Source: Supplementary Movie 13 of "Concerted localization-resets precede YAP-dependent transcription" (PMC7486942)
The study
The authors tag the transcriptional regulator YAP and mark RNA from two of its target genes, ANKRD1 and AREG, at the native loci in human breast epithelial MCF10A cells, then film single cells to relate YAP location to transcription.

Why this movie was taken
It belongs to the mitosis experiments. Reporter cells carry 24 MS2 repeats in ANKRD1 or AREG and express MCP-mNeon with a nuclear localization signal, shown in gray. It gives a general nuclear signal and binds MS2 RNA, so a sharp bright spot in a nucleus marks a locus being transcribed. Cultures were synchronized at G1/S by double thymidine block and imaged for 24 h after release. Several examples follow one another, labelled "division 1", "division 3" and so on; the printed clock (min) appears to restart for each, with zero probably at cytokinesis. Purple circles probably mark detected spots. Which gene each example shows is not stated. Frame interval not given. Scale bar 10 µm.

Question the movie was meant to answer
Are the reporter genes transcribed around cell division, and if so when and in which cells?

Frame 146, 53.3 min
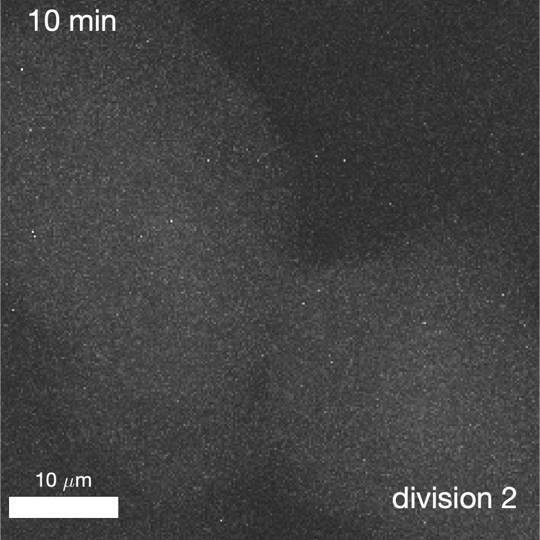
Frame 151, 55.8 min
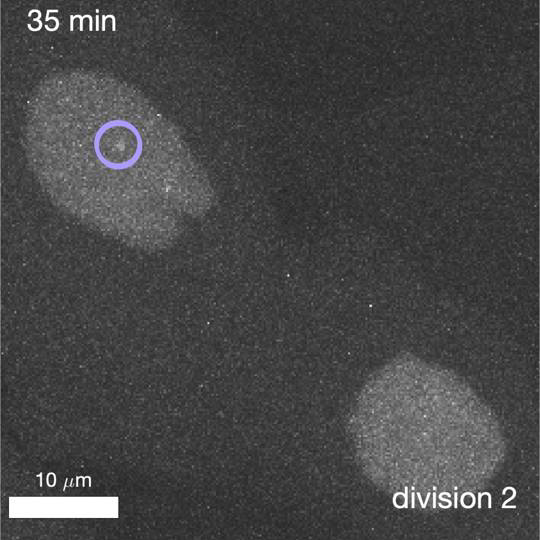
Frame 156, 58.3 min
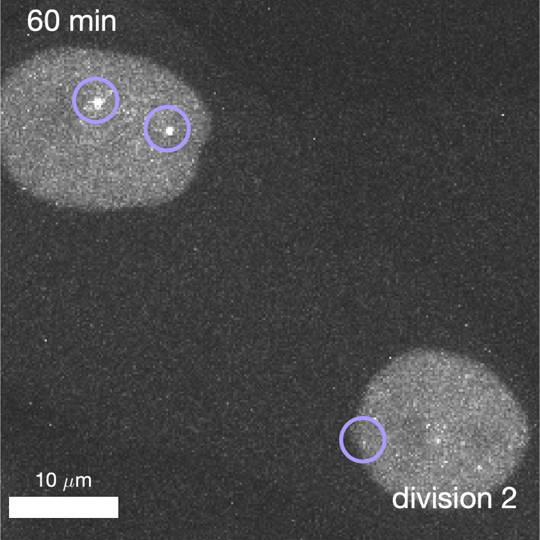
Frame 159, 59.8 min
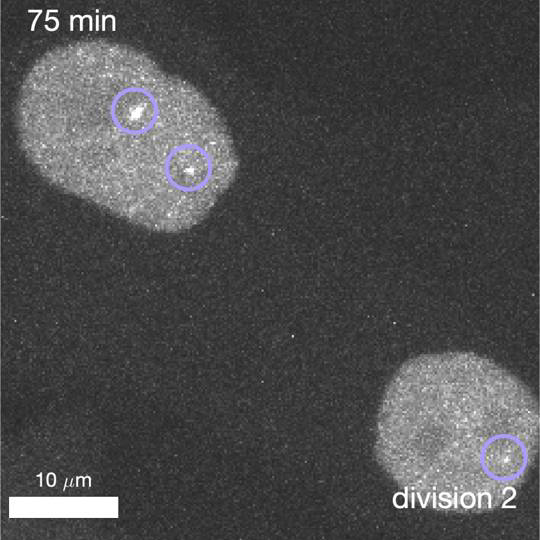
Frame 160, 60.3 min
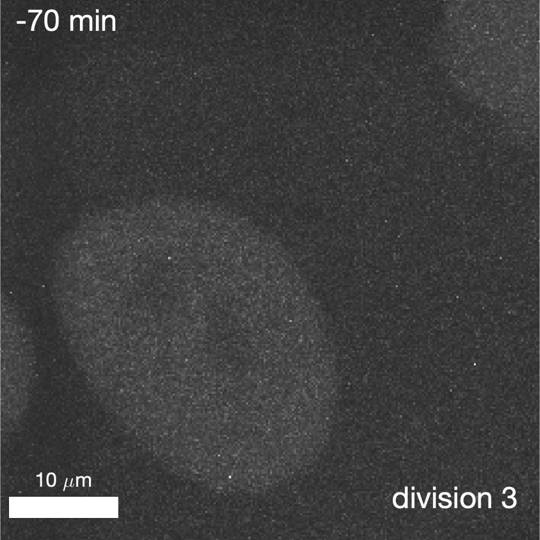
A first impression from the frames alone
Two AREG sites in one G1 nucleus start together, then burst on separate schedules. Two sites appear at 35 min and keep a spacing of about 7 µm as the nucleus turns. The first site brightens steadily, while the second fades, vanishes at 45 and 55 min, and returns at 60 and 75 min. If both are tagged alleles in one nucleus with one pool of YAP, a shared signal may permit restart while each promoter sets its own output. This is a natural intrinsic-noise test right after mitosis. Either site could also have moved in and out of focus.

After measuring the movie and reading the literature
Two AREG gene copies differ after one division
In one newly divided human breast cell, two places where the AREG gene is read became visible in the same five-minute frame and then changed brightness differently, with one undetectable in one frame while the other was bright; another gene in breast cancer cells is already known to behave this way.

Not testable here, and needed: this cell's tag genotype, the raw stacks, and YAP in the same nucleus. So allele identity, silence and a shared YAP cause all remain inferences.

After mitosis the AREG reporter switches back on, as the paper reports. In one daughter nucleus two sites are seen. Neither stands out at 30 min; at 35 min both do (z 9.2 and 8.0). They stay 5.8-7.3 um apart and turn with the nucleus. Three of five AREG daughters in this movie show two sites, as does one of about five AREG nuclei in Movie 12 before thapsigargin and none of four afterwards. Two tagged copies fit this. The PCR gel carries knock-in and wild-type bands, but does not genotype a cell.

The described time course needs correction. The second site is firmly visible in seven of nine frames, three of them without a circle. It is weak at 45 min, where one in about 150 random searches did as well, and undetected only at 55 min. Even that frame is narrow: the site's dimmest sure value is 33 against a noise maximum of 32, and a spot as weak as at 45 min could be missed. It is bright at 60 min. The first site jumps at 45 min and is then clipped by the display, so steady brightening is not supported. What survives is discordance in one nucleus: one site near its peak while the other is too low to detect.

Partly separate bursting of two copies is the best reading, about 70%. Focus is the main rival, about 20%: edge sharpness at 55 min is some 4% below its neighbours, and edge sharpness cannot locate one locus in depth. Against it, the first site stays bright and stacks were taken. An insertion elsewhere is also open.

"Start together" holds at 5-min resolution for two of three two-site daughters, both from the same mother, and the sister's second site is marginal at onset. In division 3 the circles place the starts 30 min apart, unmeasured. It is not a rule.

The paper scores at least one spot in either daughter, in Fig 7d,e, and compares no sites within a nucleus. The nearest known work is GREB1 in MCF7: two tagged alleles burst with correlation 0.01 and share total output at 0.54, in 45 cells. What is left is a possible further instance at AREG after mitosis, from one nucleus. The practical point is that the circles undercount spots.

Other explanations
(a) B moved out of focus in the dip frames, about 20%; not excluded. FOR: one undetected and one dim value, each one frame long; projection method not stated; edge sharpness at 55 min is about 4% below its neighbours (0.581 against 0.603 and 0.609). AGAINST: 45 min (0.577) is not below the 40-min value (0.520), A stays bright, and nuclei were segmented in 3D, so stacks were taken. Nuclear edge sharpness cannot show the depth of one locus.
(b) Circle or threshold artefact: shown for 35, 50 and 70 min, where B has no circle. The detector uses a 99.97th-percentile threshold and an intensity cut. For 55 min a dim B below detection remains possible.
(c) Display clipping and rising background: shown for A; it makes A's plateau unreadable but does not create B.
(d) Second site is an off-target or duplicate insertion, about 10%; nothing excludes it. FISH overlap in Fig 5b is one nucleus with one spot.
(e) Free RNA or MCP aggregate, under 5%: B keeps its place in the rotating nucleus.
Rivals a and b concern the dips and d the identity, so they overlap rather than sum.

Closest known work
Nearest: PMC5825209 (opened at keyword passages), endogenous GREB1-PP7 with two of three alleles tagged in MCF7 cells. SAME: two sites in one human breast-cell nucleus, inducible gene; unrelated bursting (Pearson 0.01), with total output shared (0.54), 45 cells; cells also followed 6 h into early G1 after division. DIFFERENT: estrogen, not YAP; first restart after mitosis is not the framing in the passages read. LEFT AS NEW here: only that AREG after mitosis may be another instance, n=1 nucleus for the discordance.
PMC13651875 (opened at passages): two HIV-1 MS2 copies per cell, uncorrelated at baseline, more correlated on stimulation; different gene, no mitosis.
PMC5161448 (opened at passages): CCND1-MS2 and beta-catenin; daughters differ in beta-catenin; no two-allele test in the passages.
PMC6994078 (opened at passages): one allele tagged, alleles separated by smFISH.
PMC7486942: source, no two-copy analysis.
Not opened: PMC9311490 (abstract), PMC4547851 (abstract). A Spector-lab study named by a reviewer was not found.

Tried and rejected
Circles as on/off data: rejected, B is visible without a circle at 35, 50 and 70 min. B off at 45 min: not accepted. B proven silent at 55 min: narrowed to undetected, because the margin over noise is small. Whole-nucleus focus loss: no large change, but a 4% lower edge sharpness at 55 min. A-B correlation: not reported, A clipped and n=9. Common onset as a rule: not supported, 2 of 3 nuclei from one mother. Movie 10 pair: unverified. The 60-min circle at the left edge of the lower nucleus (363,440) was judged marginal and not used. Photometry of division 3 and Movie 12 traces was not done.

